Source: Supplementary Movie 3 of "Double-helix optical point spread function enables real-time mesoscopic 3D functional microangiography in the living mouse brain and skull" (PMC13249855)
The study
The authors build a fluorescence microscope whose phase mask turns each point emitter into two lobes; the angle of the lobes gives its depth. They use it to map vessels and blood flow in 3D in living mice.

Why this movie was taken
It shows tracked red blood cells in one selected region of the cortical vasculature of an isoflurane-anaesthetised C57BL/6J mouse. A small fraction of red cells was labelled with the membrane dye DiD, injected intravenously and filmed in widefield mode through a cranial window over the primary somatosensory cortex. This is a computed 3D rendering, not raw camera images. The orange-yellow structure is presumably the vessel map rebuilt from accumulated tracks, and the small blue cubes presumably individual localised red cells in each frame; the colours are not explained. Single panel, no vessel labels. Scale bar 50 µm. No clock is printed; a 200 Hz frame rate is mentioned for this imaging mode, but the movie's frame interval and playback speed are not stated.

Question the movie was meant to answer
Where, and in which directions, do individual red blood cells move through the vessels of this region in 3D?

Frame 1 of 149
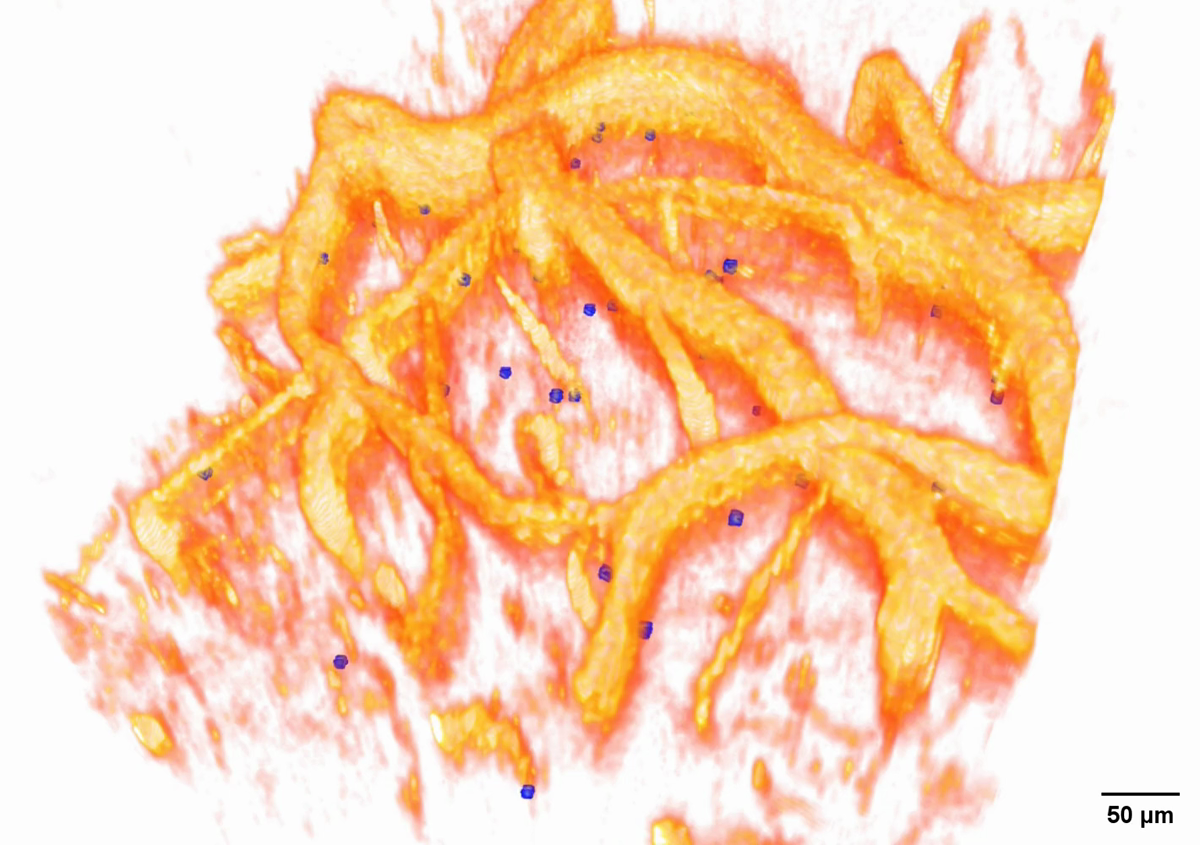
The cortical circulation of an anaesthetised mouse is delivering blood to the somatosensory cortex and draining it. In cortex generally, arteries branch over the surface and send arterioles down into the tissue; capillaries there exchange oxygen and glucose, and venules return blood to surface veins. Red cells, about 6 µm across in mice, carry most of the oxygen, and isoflurane dilates pial vessels and raises capillary red-cell flow (PMC4775210). Only a few cells carry DiD in their membranes, so each can be followed singly, and its path gives the direction and speed of the blood around it.

Here several broad, arching trunks, roughly 40 µm wide, join or cross one another and give off much thinner branches, some probably vessels diving into cortex. This map presumably sums many earlier passages, so a filled vessel records past traffic, not its present cell content. About two dozen labelled cells are marked, scattered along trunk margins and in the sparsely mapped spaces between. Those in the gaps may occupy capillaries crossed too rarely to be mapped, or be depth-localisation errors; cells inside trunks may be hidden by the vessel surface. Nearer cells are drawn larger, so distances are approximate. Shape alone cannot separate arteries from veins, and a single frame shows no flow direction: that needs the coming displacements.

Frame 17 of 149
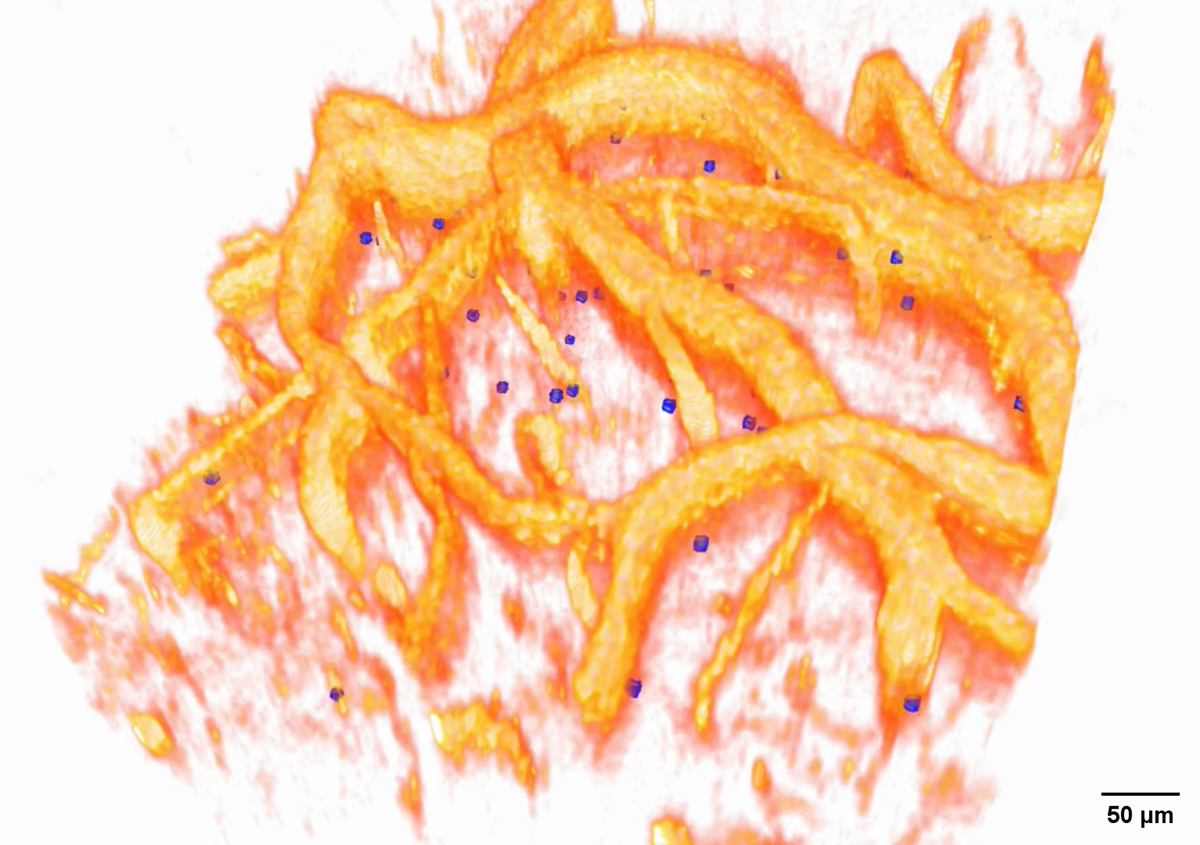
Blood beside the lower arching trunk is flowing away from the junction with its neighbouring trunk and down toward the arch's free end. Two labelled red cells probably show this: one along the inner curve shifts about 28 µm and another farther along about 39 µm, both following the bend. This coherent motion makes random depth error unlikely for them, though it does not settle whether they travel in this trunk or a vessel behind it. One direction in one limb cannot say artery or vein.

Elsewhere cells move much less: a pair in the central gap stays almost in place, and a nearby one shifts roughly 10 µm. They may be in capillaries, where red cells generally travel slower and can pause, or moving mainly along the viewing axis. Other cells appear or vanish, so their matches are uncertain.

All cells hold still together before moving late in the interval, which suggests a held display rather than arrested flow, so these distances cannot be turned into speeds.

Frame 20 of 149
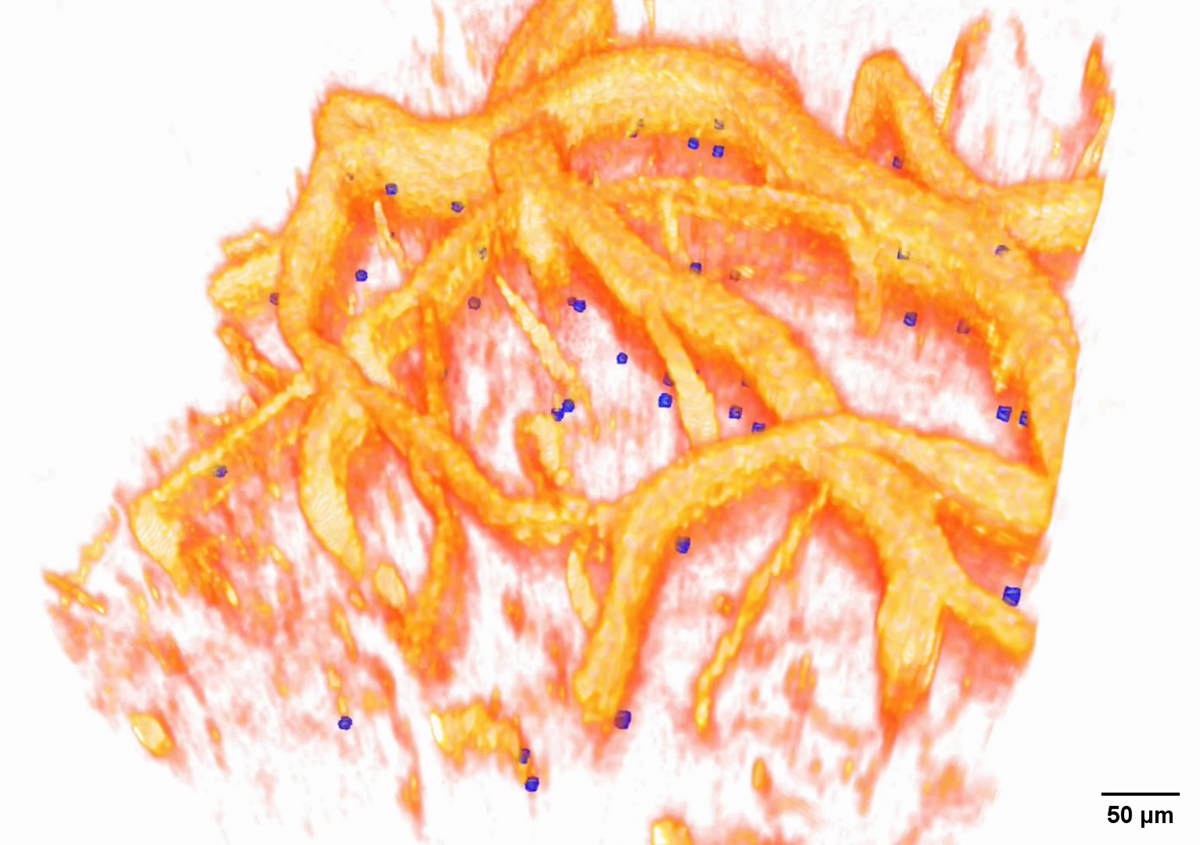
Blood keeps running the same way down the near limb of the lower arch, which strengthens the earlier direction reading. The cell on its inner curve advances about 12 µm along the bend, and the one near the free end about 21 µm, in uneven steps. A third cell, first seen at the end of the forked far limb, rises roughly 20 µm toward the arch while fading from view, probably as it passes behind the vessel surface. If so, blood may climb the far limb and descend the near one, though one cell is weak evidence.

Another cell descends about 24 µm beside the upper-left trunk. The central pair only shifts back and forth by about 10 µm, so its small displacements look more like localisation jitter around slow or stalled cells than net flow. In the thin outlying branch, a cell creeps about 7 µm toward the trunk junction, too little to establish direction. New cells, including two near the lower margin, cannot be matched to earlier ones.

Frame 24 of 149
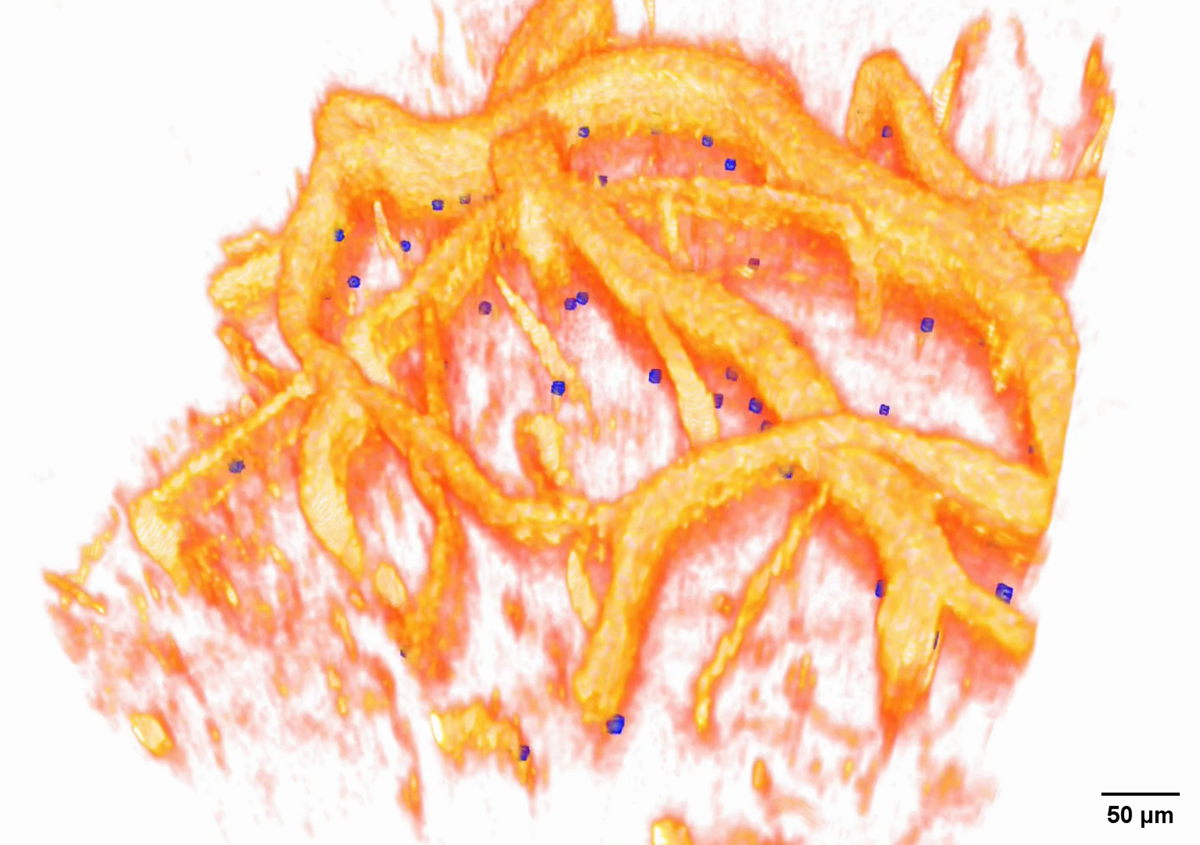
Blood is running along two limbs of the upper-left trunk in diverging directions. Along its lower margin, one labelled red cell travels about 32 µm toward the central junction, and another ahead of it moves the same way before fading. On the inner side of the descending limb, a newly seen cell drops about 32 µm, agreeing with the earlier descent there. A shared feeding point near the bend would explain this, as at an arterial branch, but two overlapping vessels would look the same.

In the thin outlying branch, the cell advances another 11 µm toward the trunk junction, so that direction is now more credible. If the branch really joins there, it probably drains into the trunk. A cell in the far upper-right loop climbs about 20 µm.

The lower arch adds little: its inner-curve cell is lost, and the one at the free end shifts only about 5 µm, perhaps slowing or turning along the viewing axis. The central pair still shows no net flow.

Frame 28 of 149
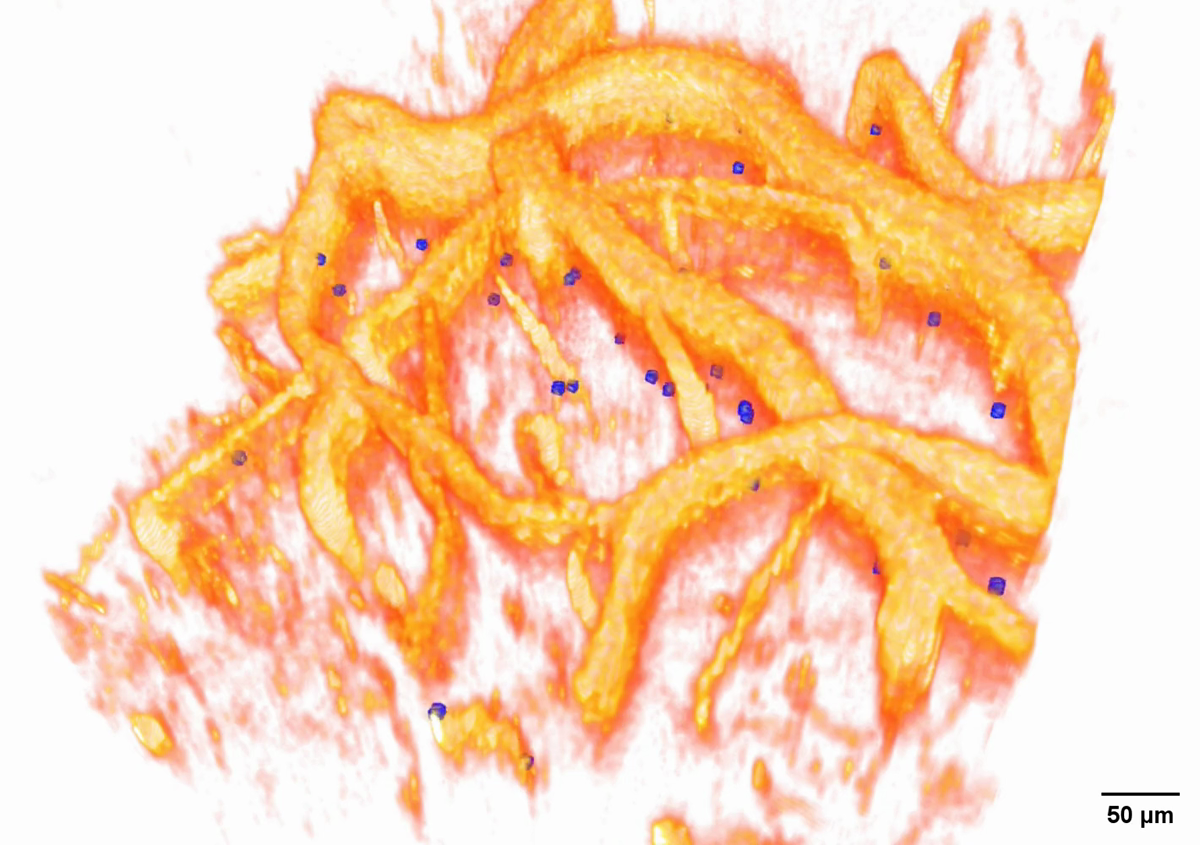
The two-limb circuit suggested earlier for the lower arch gains support, with blood climbing one limb and descending the other. Beside the forked limb, a labelled red cell rises about 13 µm toward the arch in two steps. Under the crest, another slips about 20 µm toward the descending limb. This is the second climbing cell, but hidden overlapping vessels could still mimic one route.

Along the upper-left trunk, a faint cell continues toward the central junction before being lost, and one just below it advances about 11 µm the same way. On the descending limb's inner side, a cell drifts about 10 µm downward, so the flow still diverges.

The central pair, at the tip of the thin diving vessel, lies almost exactly where it was at the start, consistent with a stall, very slow flow or axial movement. A different close pair, nearer the junction, shifts together about 15 µm toward the overlying trunk. That shift runs along the direction in which cells scatter most, probably depth, so slow capillary flow there is possible but not secure. The outlying-branch cell barely moves.

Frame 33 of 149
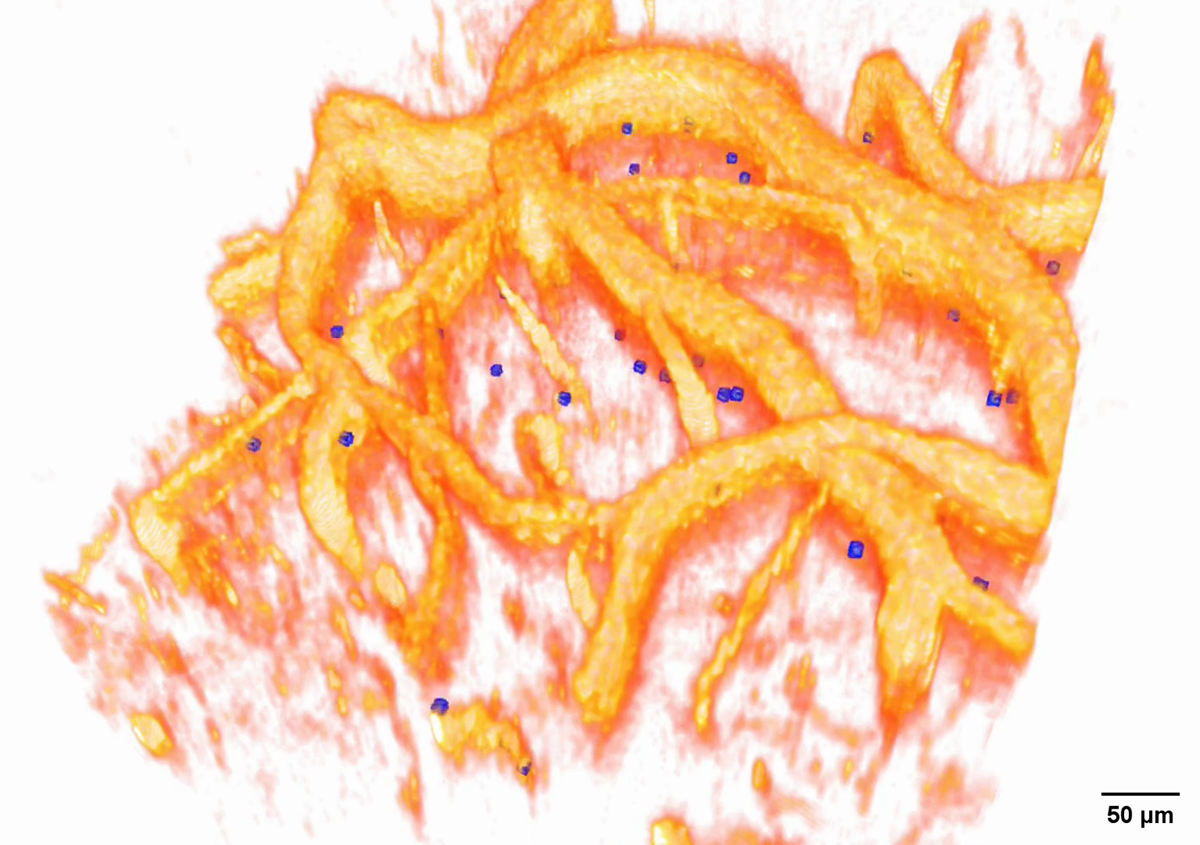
Blood continues down the inner side of the upper-left trunk's descending limb: one labelled red cell drops about 26 µm in steps, repeating the route of earlier cells there. Beside the forked limb of the lower arch, a red cell climbs another 18 µm or so toward the crest, and one under the crest slips toward the descending limb before being lost, so the proposed up-and-over route holds.

Along the underside of the diagonal trunk, several red cells, including a close pair beyond the thin side vessel, shift about 8 to 17 µm toward the central junction. Most do so gradually, and sideways as well as upward, which favours slow directed flow over depth scatter. They could share one slow vessel or lie in separate capillaries behind the trunk. The cell at the diving vessel's tip shows no net movement, so slow drift is not universal.

The outlying-branch cell gains another 12 µm toward the trunk junction, consistent with drainage. The far upper-right loop's cell stops climbing and slips down about 7 µm while still moving the same way sideways, as if rounding the loop's bend.

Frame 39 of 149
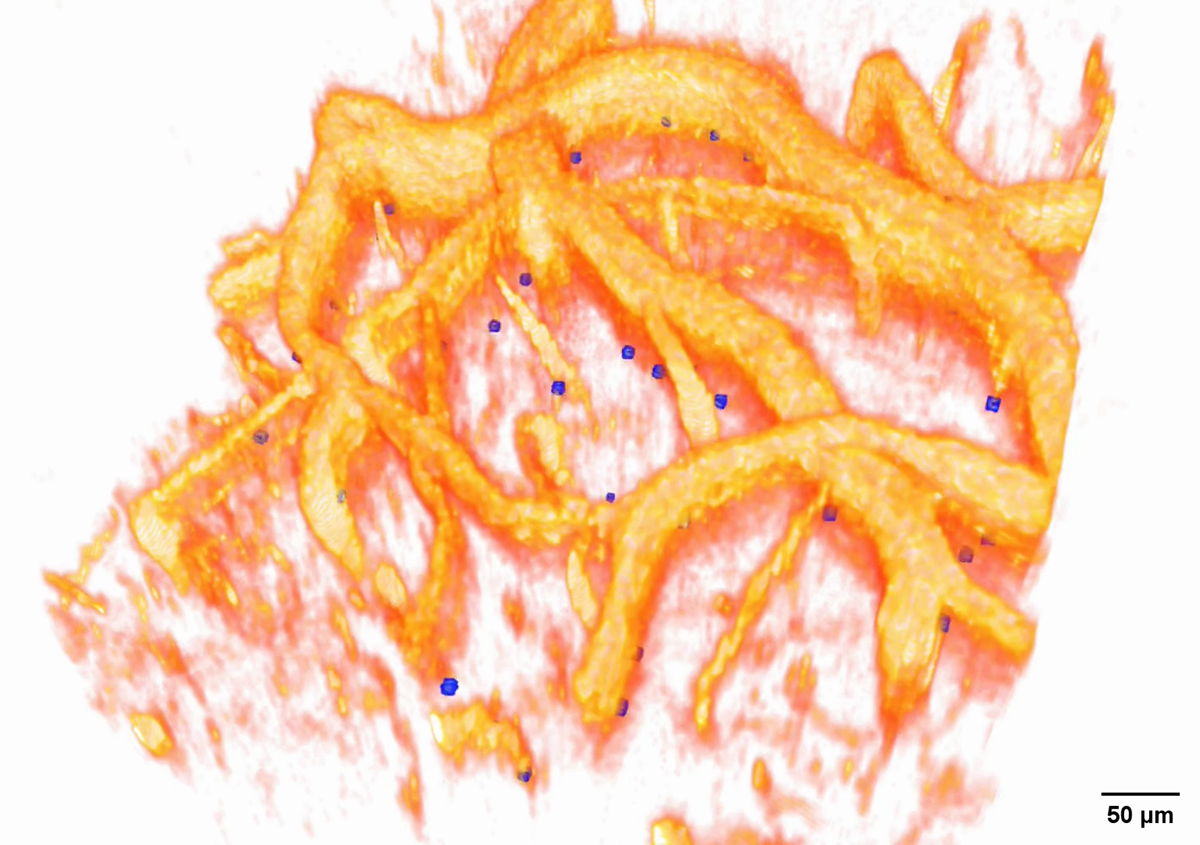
The lower arch carries blood up its forked limb, under the crest and down its near limb, with labelled red cells now tracing all three stretches. One climbs steadily about 29 µm beside the forked limb, a faint one beneath the crest shifts about 31 µm toward the near limb, and another descends that limb by roughly 30 µm. A cell on the stem's opposite edge also appears to rise about 25 µm, although only a sliver of it shows past the vessel surface. Beside the fork's side arm, at least one cell moves toward the stem, by about 17 µm if the same one is followed; a second close by makes the match uncertain. Such converging flow would suit tributaries joining a vein, although hidden overlapping vessels remain possible.

Below the upper-left trunk's crossing, a cell moves another 36 µm downward, extending that descending route. Under the diagonal trunk, the close pair beyond the side vessel spreads apart: the leader travels about 20 µm toward the central junction and is lost, while the follower advances about 11 µm the same way. Both therefore support slow directed flow there.

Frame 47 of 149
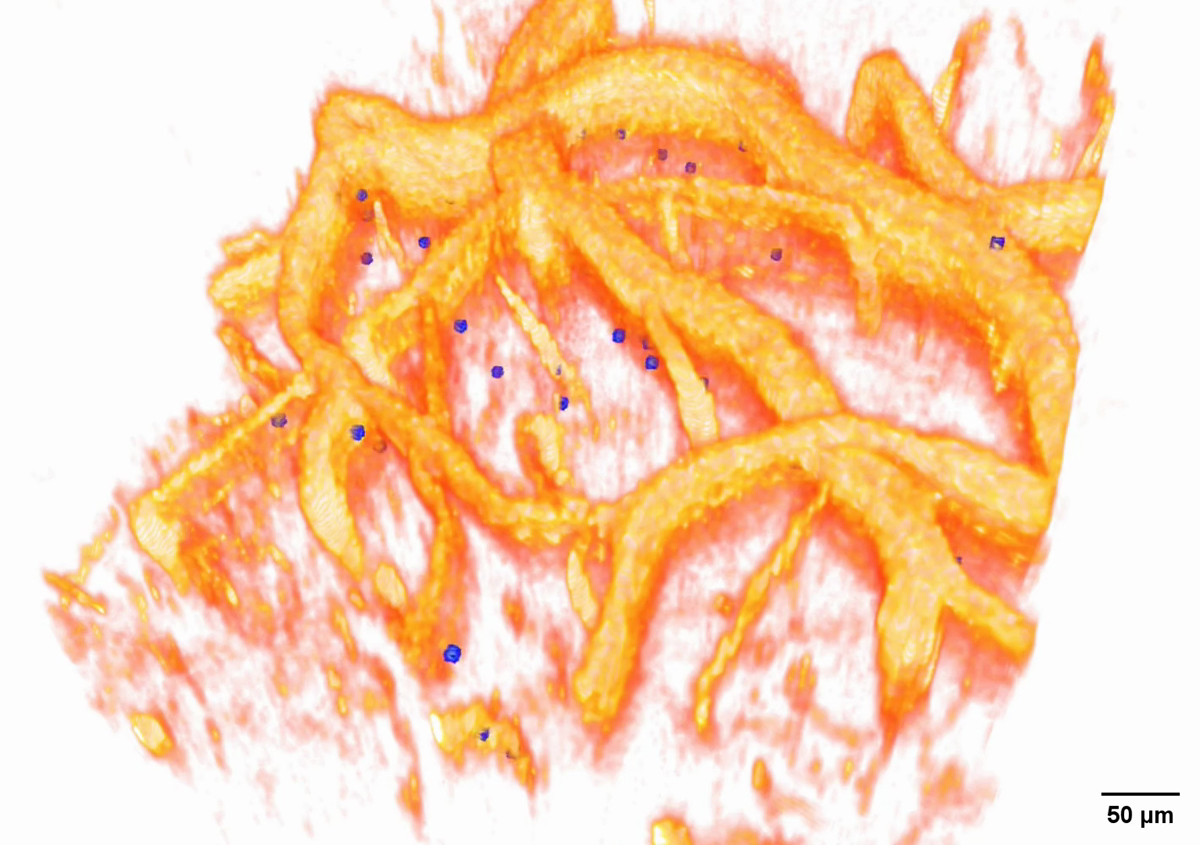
A slow file of red cells is now moving away from the central junction in the space beneath the top trunk. The labelled cell nearest the junction advances about 32 µm in steps, two ahead of it gain roughly 10 to 14 µm, and another follows. Such shared, gradual motion would suit a small vessel, though the trunk could hide a wider one.

The upper-left flow still diverges: one cell drifts about 19 µm toward the central junction while another drops about 22 µm along the inner descending limb. The outlying-branch cell creeps a further 15 µm or so inward. Under the diagonal trunk, three cells drift about 7 to 15 µm toward the central junction, continuing the slow flow there.

Below the crossing, the lowest cell edges up about 20 µm in jittery steps, opposite to the descent seen higher up, perhaps in another vessel. In the lower arch, a cell descends past the near limb's end. The cell at the stem's edge dips and recovers before fading, so the climb I proposed there may be no more than depth scatter.

